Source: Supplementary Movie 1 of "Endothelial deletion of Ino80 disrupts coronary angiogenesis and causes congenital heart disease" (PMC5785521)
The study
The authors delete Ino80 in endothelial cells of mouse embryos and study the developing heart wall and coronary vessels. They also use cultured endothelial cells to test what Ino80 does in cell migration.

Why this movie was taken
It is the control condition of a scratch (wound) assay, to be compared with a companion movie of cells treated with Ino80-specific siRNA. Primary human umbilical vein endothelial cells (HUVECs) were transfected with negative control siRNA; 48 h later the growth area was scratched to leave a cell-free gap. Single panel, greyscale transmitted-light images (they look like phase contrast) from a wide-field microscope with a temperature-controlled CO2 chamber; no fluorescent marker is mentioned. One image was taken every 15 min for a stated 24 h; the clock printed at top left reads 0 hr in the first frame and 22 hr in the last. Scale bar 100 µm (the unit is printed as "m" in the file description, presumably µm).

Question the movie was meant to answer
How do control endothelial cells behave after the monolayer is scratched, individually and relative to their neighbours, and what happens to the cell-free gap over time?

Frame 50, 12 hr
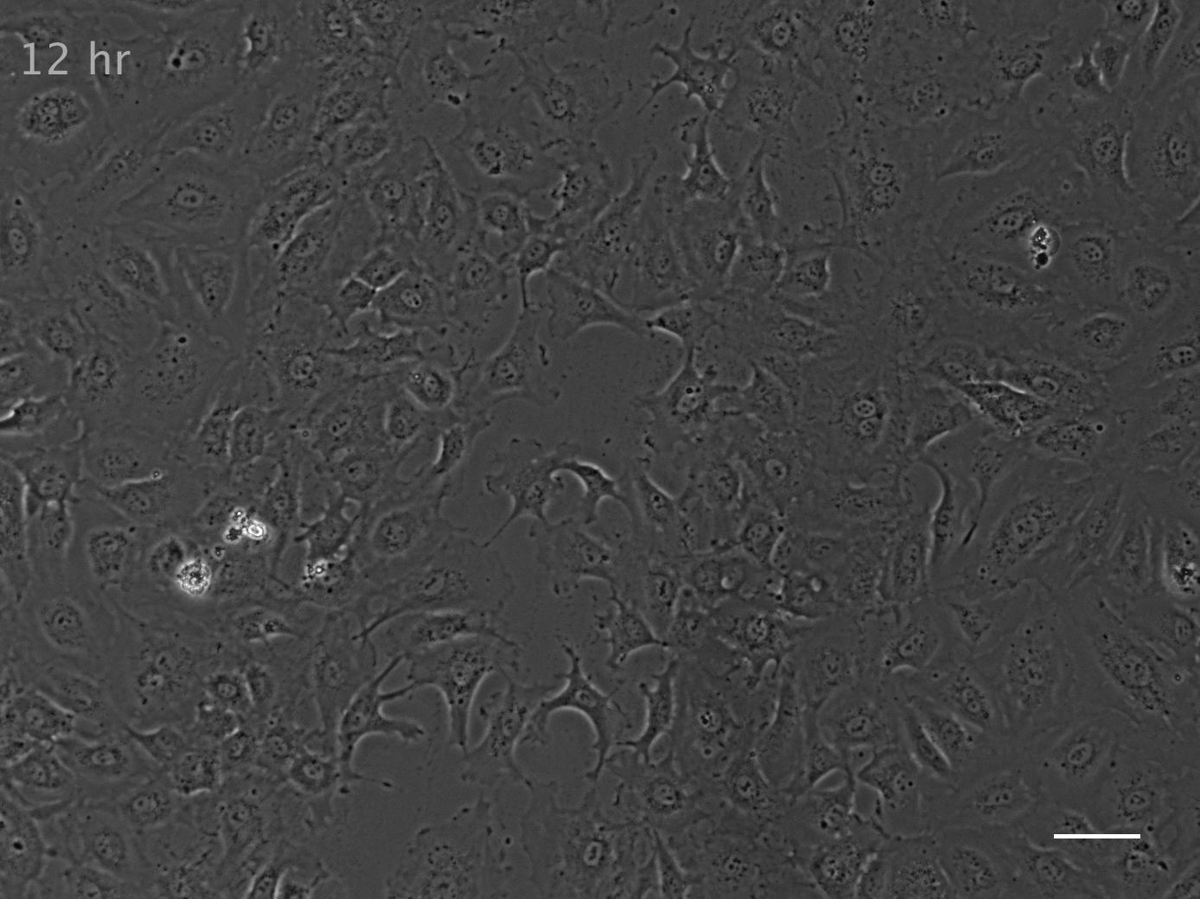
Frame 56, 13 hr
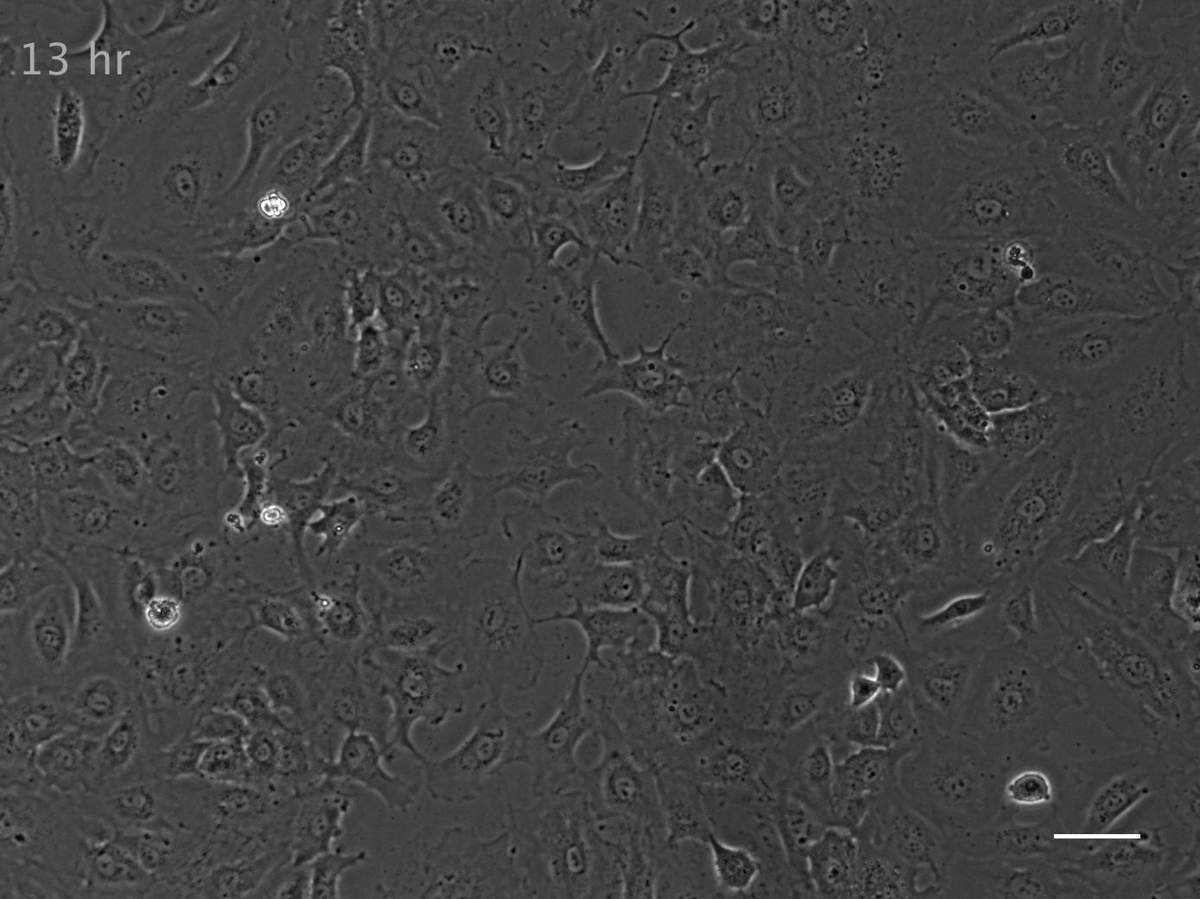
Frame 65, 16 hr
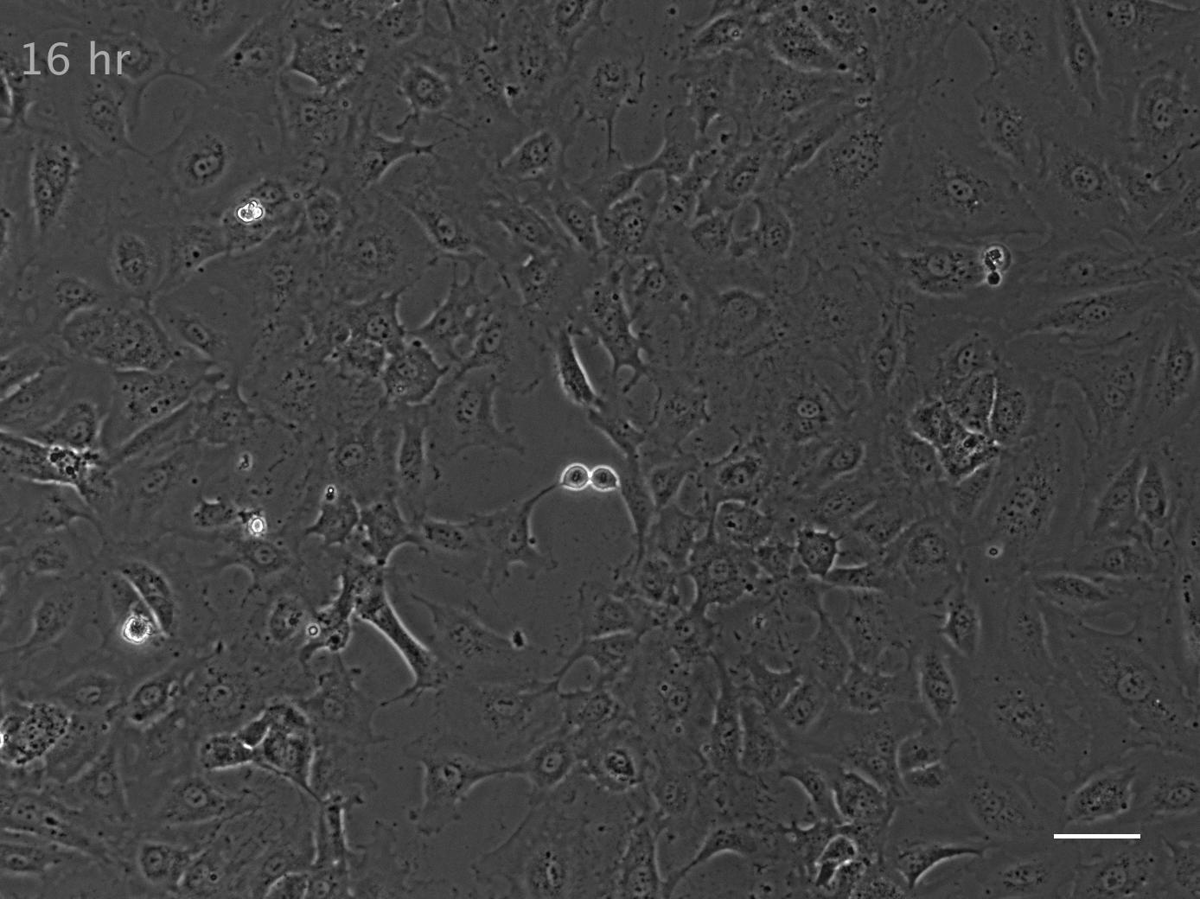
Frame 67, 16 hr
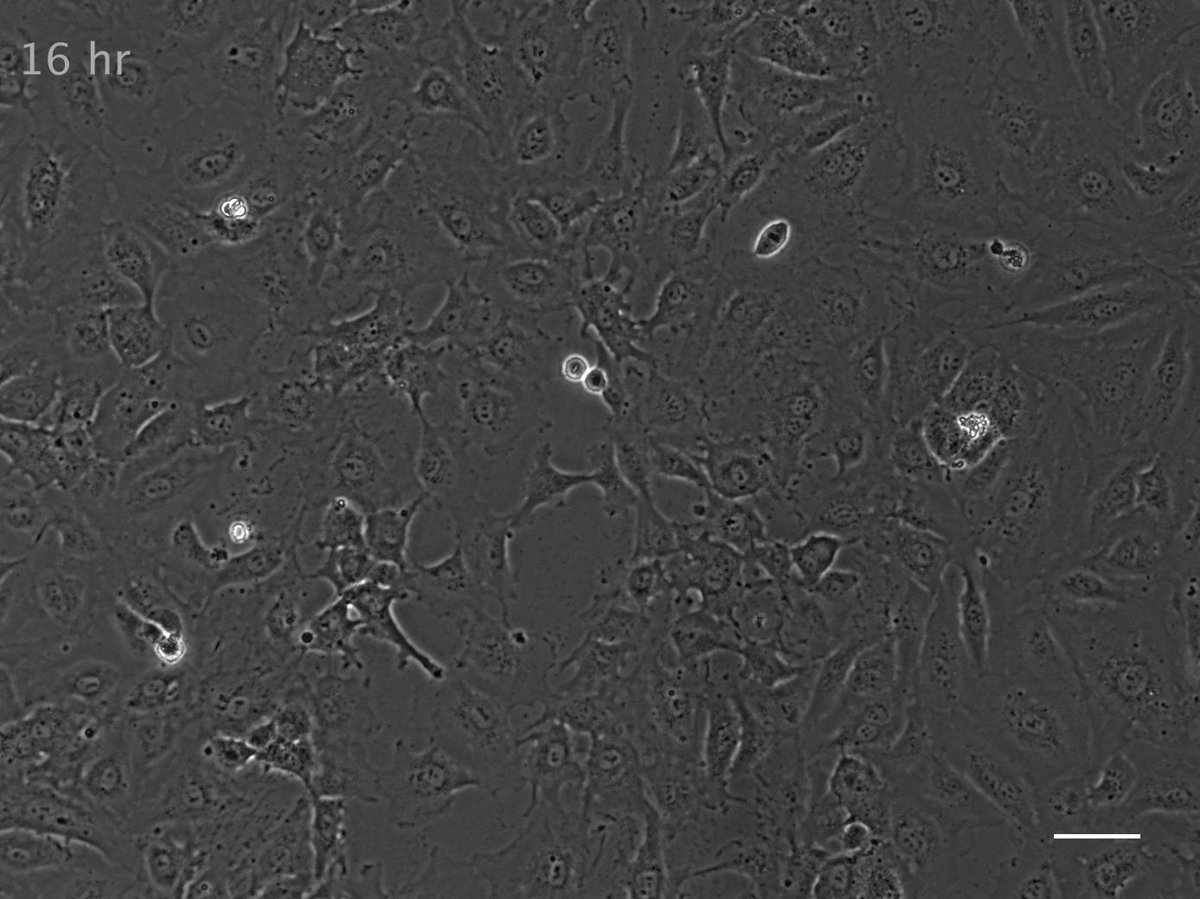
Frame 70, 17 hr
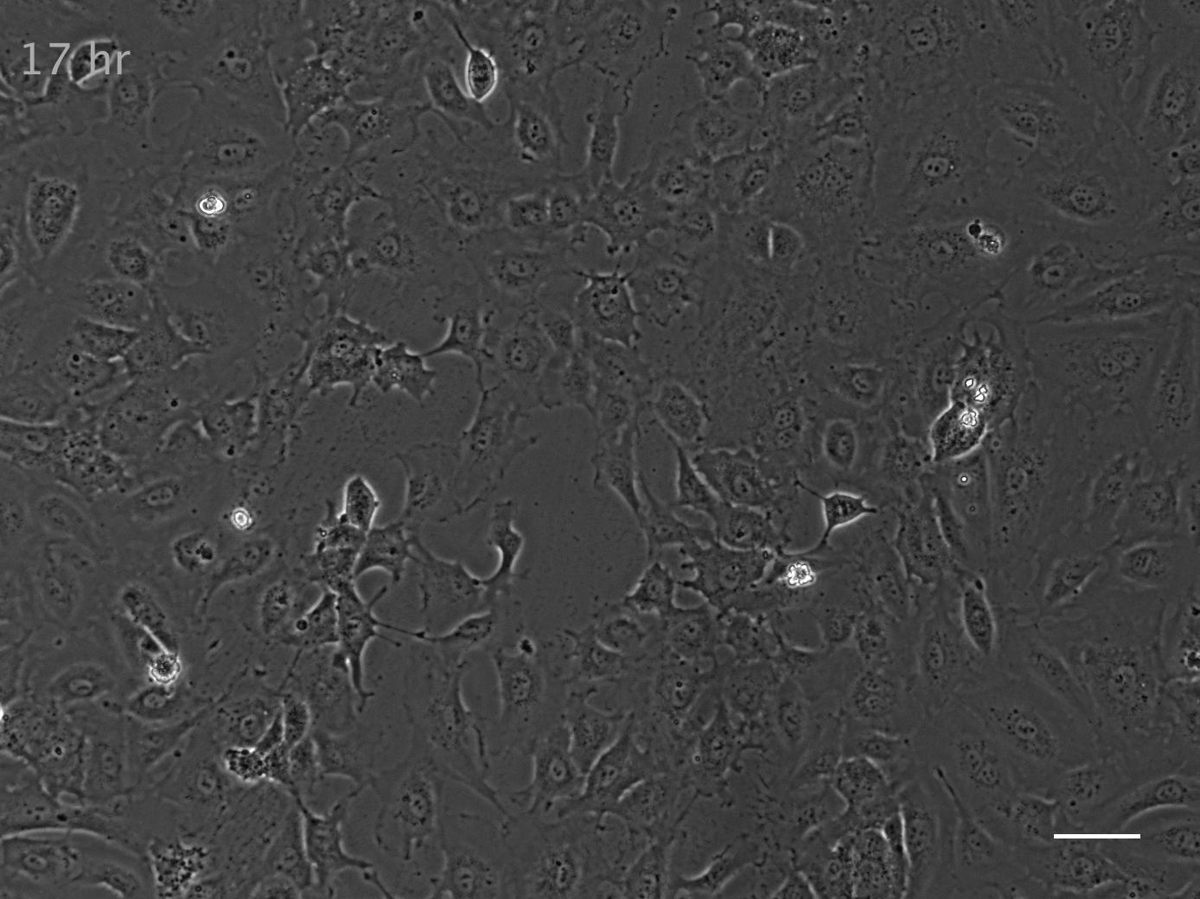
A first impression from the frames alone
Contact between the sheets does not quiet the cells: bridges form and break for more than 10 hours and some bare area returns. Seen: leaders meet around 10 hr, yet seam cells are still arched, stellate and protruding at 22 hr. A large oval opening bounded by a thin arched cell is present at frame 63, a bridge of daughter cells parts around frames 67-70, and patches about 0.1 mm wide remain at the end. Known: confluent endothelium normally becomes restrained by contact. Inference: the system behaves as if traction stays above the strength of new junctions, or as if cell density is too low to cover the area, so it settles into turnover rather than finishing. This matters because this movie is the control baseline.

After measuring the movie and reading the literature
One closed endothelial wound briefly reopens, then refills
In one control movie, after the two edges of a scratched sheet of blood-vessel cells met, one hole about a fifth of a millimetre across opened at the seam and then filled again; the sheet was sparse, which may be why, but the cause was not tested.

What could not be tested comes first. There is one control movie and one large reopening, so nothing here says how often this happens. The Ino80 movie was still closing at its end. Link lifetimes, junctions and forces were not measured.

When the two control sheets meet, the seam does not close once and for all. In a fixed box, bare substrate falls from 75,000 µm² at frame 41 to 4,600 at frame 57, climbs to 31,600 by frame 74, drops to 9,500 at frame 78, returns to about 20,000 at frames 81-83 and ends near 11,000. Texture alone gives the same dip and rebound. Of the area bare at frames 63-73, 79-86% had been covered throughout frames 54-58 (58-83% by texture alone), so most of the hole is reopened. Spread cells contract into arcs at frames 58-62 while a neighbour divides; the bridge cell divides at frame 65 and the bridge has parted by frames 69-70.

Several measurements limit the finding. The rebound is about 4% of the early gap. Bare area summed over the seam ends at its lowest value, 11,600 µm², so the return is transient, and most of the bare area at frame 90 cannot be shown to be reopened. Contact does end directed drift, and seam cells then move at about 19 µm/h, like cells deep in the sheets (23 and 17). Under a permissive mask the deep-right sheet has nearly as much apparent bare area as the seam; under a strict mask it has far less. Whether the seam is special is unresolved.

Low density is the likeliest cause, by inference. Three hand-counted windows give 1.3-1.5 x 10^4 cells per cm², against 7-8 x 10^4 for a complete HUVEC monolayer and 11-12 x 10^4 for low motility in another study. Weak young junctions and division remain possible.

The paper says the control wound closed by 16 h, yet Fig. 5c outlines openings in this field at 16 h, without saying that the central one had been nearly covered two hours earlier. The nearest work already describes small gaps in scratched HUVECs that quickly close. What remains new is one larger opening at a merged seam: a caution that coverage in this control fluctuates after nominal closure.

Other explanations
1. Traction exceeds the strength of young seam junctions (about 15% as dominant cause). For: concave arched edges and a bridge that thins and parts; fewer strictly bare patches deep. Against: deep cells move equally fast; arched cells also occur deep in the sheet. No force or cadherin data, so untestable here.
2. Cell rounding for division drives the opening (about 10%). For: a cell on the right rim rounded and divided at f58-60, just as the hole opened, and the bridge cell divided at f64-65 before the bridge parted. Against: retraction of a non-dividing spread cell to the left is visible at the same time. Two divisions beside one hole cannot separate cause from coincidence.
3. Segmentation or flat-lamella artefact for the main hole (under 5%). Against: two masks agree and the phase-bright rim is plain by eye. It remains a live worry for small patches and for the deep boxes.
4. Cell death or toxicity (about 5%). For: bright rounded cells and debris accumulate late. Against: no death seen in the hole as it opens; divisions continue.

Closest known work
Nearest: PMC5738342 (passages opened): scratched confluent HUVECs; small gaps between leader cells appear and are quickly closed by junctional lamellipodia, overall integrity conserved; subconfluent cultures are highly dynamic with randomised migration. Same cells and assay. Left as new: one larger opening (about 0.16 x 0.19 mm) at an already merged seam.
PMC13137838 (passages opened): HUVEC motility and junction maturation depend on density; no scratch seam in the passages read.
PMC7815704 (passages opened): review; spontaneous intercellular gaps closed by junctional lamellipodia, activity density dependent.
PMC13469578 (opening part read): model of holes that open and heal in epithelial monolayers; different mechanism.
Searches match titles and abstracts only, so absence of a closer report is weak evidence.

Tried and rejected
The first segmentation run returned nothing; cv2 was unavailable. Texture alone confuses flat lamellae with bare substrate in the deep sheets, and the strict motion criterion underestimates holes with moving rims, so a combined mask was used and checked against texture alone. Block matching recovered an imposed shift exactly, but few seam windows pass the quality cut. Seam restlessness as a special property was rejected: speeds match deep cells. A lasting gain of bare area was rejected: the seam total ends at its lowest. Mitosis as cause of the opening could not be excluded. Link lifetime was not tracked.

